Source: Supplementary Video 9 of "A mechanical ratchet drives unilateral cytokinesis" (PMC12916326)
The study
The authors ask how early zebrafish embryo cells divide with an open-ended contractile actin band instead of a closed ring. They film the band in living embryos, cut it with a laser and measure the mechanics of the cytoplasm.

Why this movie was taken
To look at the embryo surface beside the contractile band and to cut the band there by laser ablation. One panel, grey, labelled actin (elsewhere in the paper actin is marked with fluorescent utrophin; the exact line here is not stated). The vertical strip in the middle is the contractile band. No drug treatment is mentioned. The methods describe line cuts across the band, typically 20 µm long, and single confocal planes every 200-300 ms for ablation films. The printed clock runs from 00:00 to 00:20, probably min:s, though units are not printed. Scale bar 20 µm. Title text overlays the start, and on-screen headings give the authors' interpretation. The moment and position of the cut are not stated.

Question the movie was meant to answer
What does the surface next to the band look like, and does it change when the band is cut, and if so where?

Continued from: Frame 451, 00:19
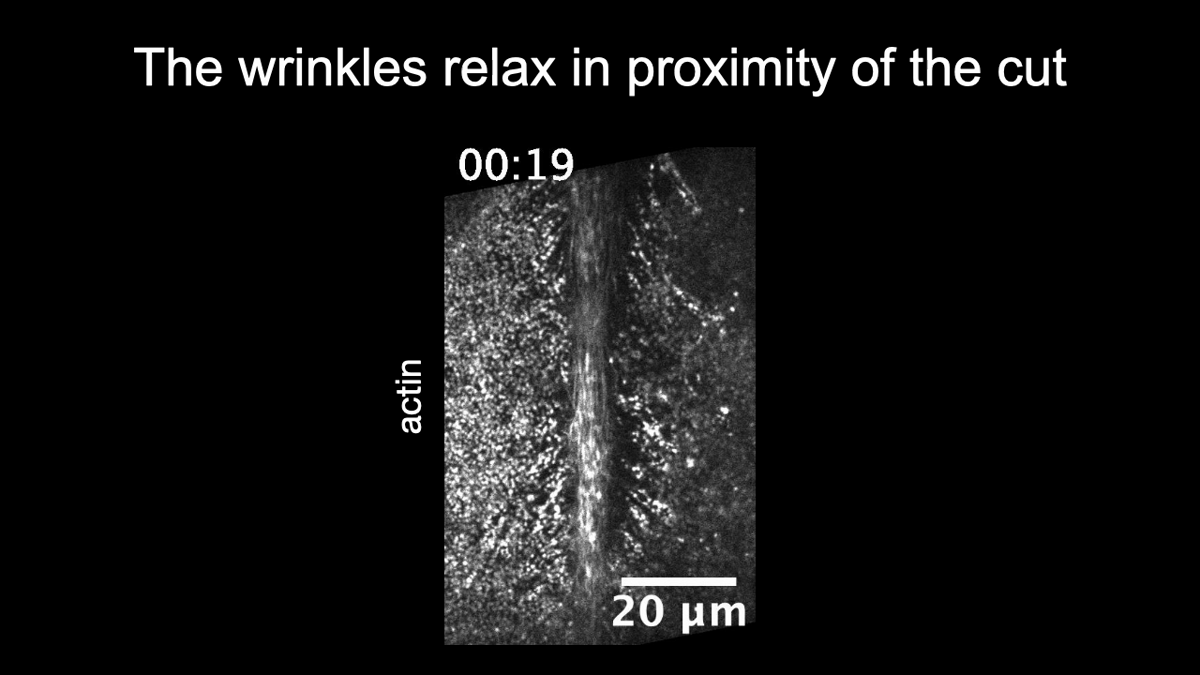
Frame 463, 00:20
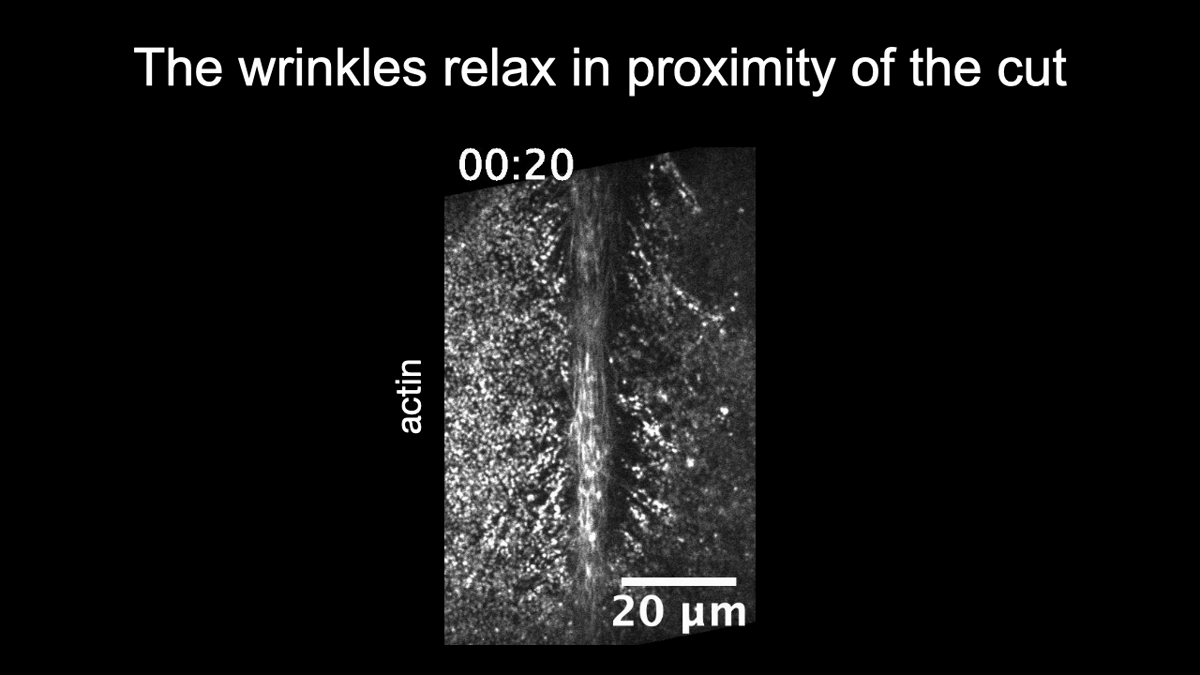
The severed band and its cortex did not visibly change in the last second. The gap stays at about 12 µm, fine strands cross it with most of the pre-cut brightness, and the ends do not rejoin, so the stumps probably remain anchored by cortex and cytoplasm about 18 seconds after the cut.

One detail limits the relaxed zone on the narrower flank. A long curved row of actin puncta starts beside the far stump and runs outward until it lies level with the gap, some 10–17 µm from the band, and it persists. If it is a fold crest, the far stump probably still supports it, so the fold loss is confined to the cortex close to the gap and is not complete at that level along the band.

Overall, the film supports band tension maintaining nearby folds, with the recoil itself spreading tens of micrometres along the band. In another film of the same study, a cut through cortex alone stays about 1.5 µm wide, so laser damage alone does not open such a gap; that cut lay in unfolded cortex, however, so damage to the folds themselves is not excluded. The band's slow sliding before the cut fits shear making the folds oblique but does not prove it.

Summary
An early zebrafish blastomere divides with an actin band that has free ends. In zebrafish embryos, furrows do not form when myosin II is inhibited (PMC5498032), so the band is presumably contractile and its tension must be held by the surrounding cortex and cytoplasm. At 00:00 the intact band has straight lengthwise strands, and actin puncta on both flanks form oblique rows, probably crests of cortical folds. Until 00:01 the band and adjacent cortex slide together at about 0.1 µm/s, in the direction the chevrons point, while cortex 25 µm away stays still. At 00:02 scan smear blurs the field and a slit appears across the band. The gap opens to about 3 µm by 00:03, 8 µm by 00:05 and 10 µm by 00:08, then levels off near 12 µm. This fast, slowing recoil indicates released tension resisted by drag and anchorage. The recoil fades gradually, still nearly 1 µm at 45 µm along the band, but reaches only about 15–20 µm sideways into the cortex. Folds beside the gap lose alignment by 00:05, while those near the dense patch persist to 00:20. Actin signal refills the gap without drawing the ends together.

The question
Largely answered for this one cut. The surface beside the band carries oblique rows of actin puncta on both flanks (sharp frames at 00:00), consistent with wrinkles. After the cut, rows within about 10 µm of the cut scatter on the wider flank, and on the narrower flank from the gap to about 13 µm along the near stump (00:05 to 00:20); rows about 20 µm away persist, and so do rows beside the far stump on the narrower flank. The result supports band tension maintaining nearby wrinkles. It does not show how wrinkles form. Laser damage or focus change could contribute, since the slit reached past the band and only one plane is shown; in another film of the study, a cut through unfolded cortex alone stayed about 1.5 µm wide.

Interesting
1. Actin signal in the gap rises steadily to about four-fifths of its pre-cut level by 00:20 while the ends stay apart. It is brightest in mid-gap, exposed longest, and the dark margin beside the band does not brighten, so a general focus change is unlikely. The band may rebuild in place; utrophin rebinding is possible. Confidence is moderate for local filling, low for new actin. Test: recut the refilled gap, and compare bleaching alone, with actin and myosin labelled and z-stacks.

2. The band slid toward the chevron points before the cut, dragging cortex that moved less with distance. On the narrower flank, folds were lost along the stump that recoiled against this sliding and kept beside the stump that recoiled with it. Shear by the band may make the folds oblique. The sliding is measured; its role is speculative. Test: image the whole band to see whether sliding and slant reverse at its midpoint.

3. Recoil fades over tens of micrometres along the band, farther than fold loss extends. Distributed anchors may take up the load gradually, with folds vanishing only where enough tension is lost. Confidence is moderate for the recoil profile, low for the anchor's identity. Test: map displacement against distance after cuts, then soften the cytoplasm or weaken band–cortex links.

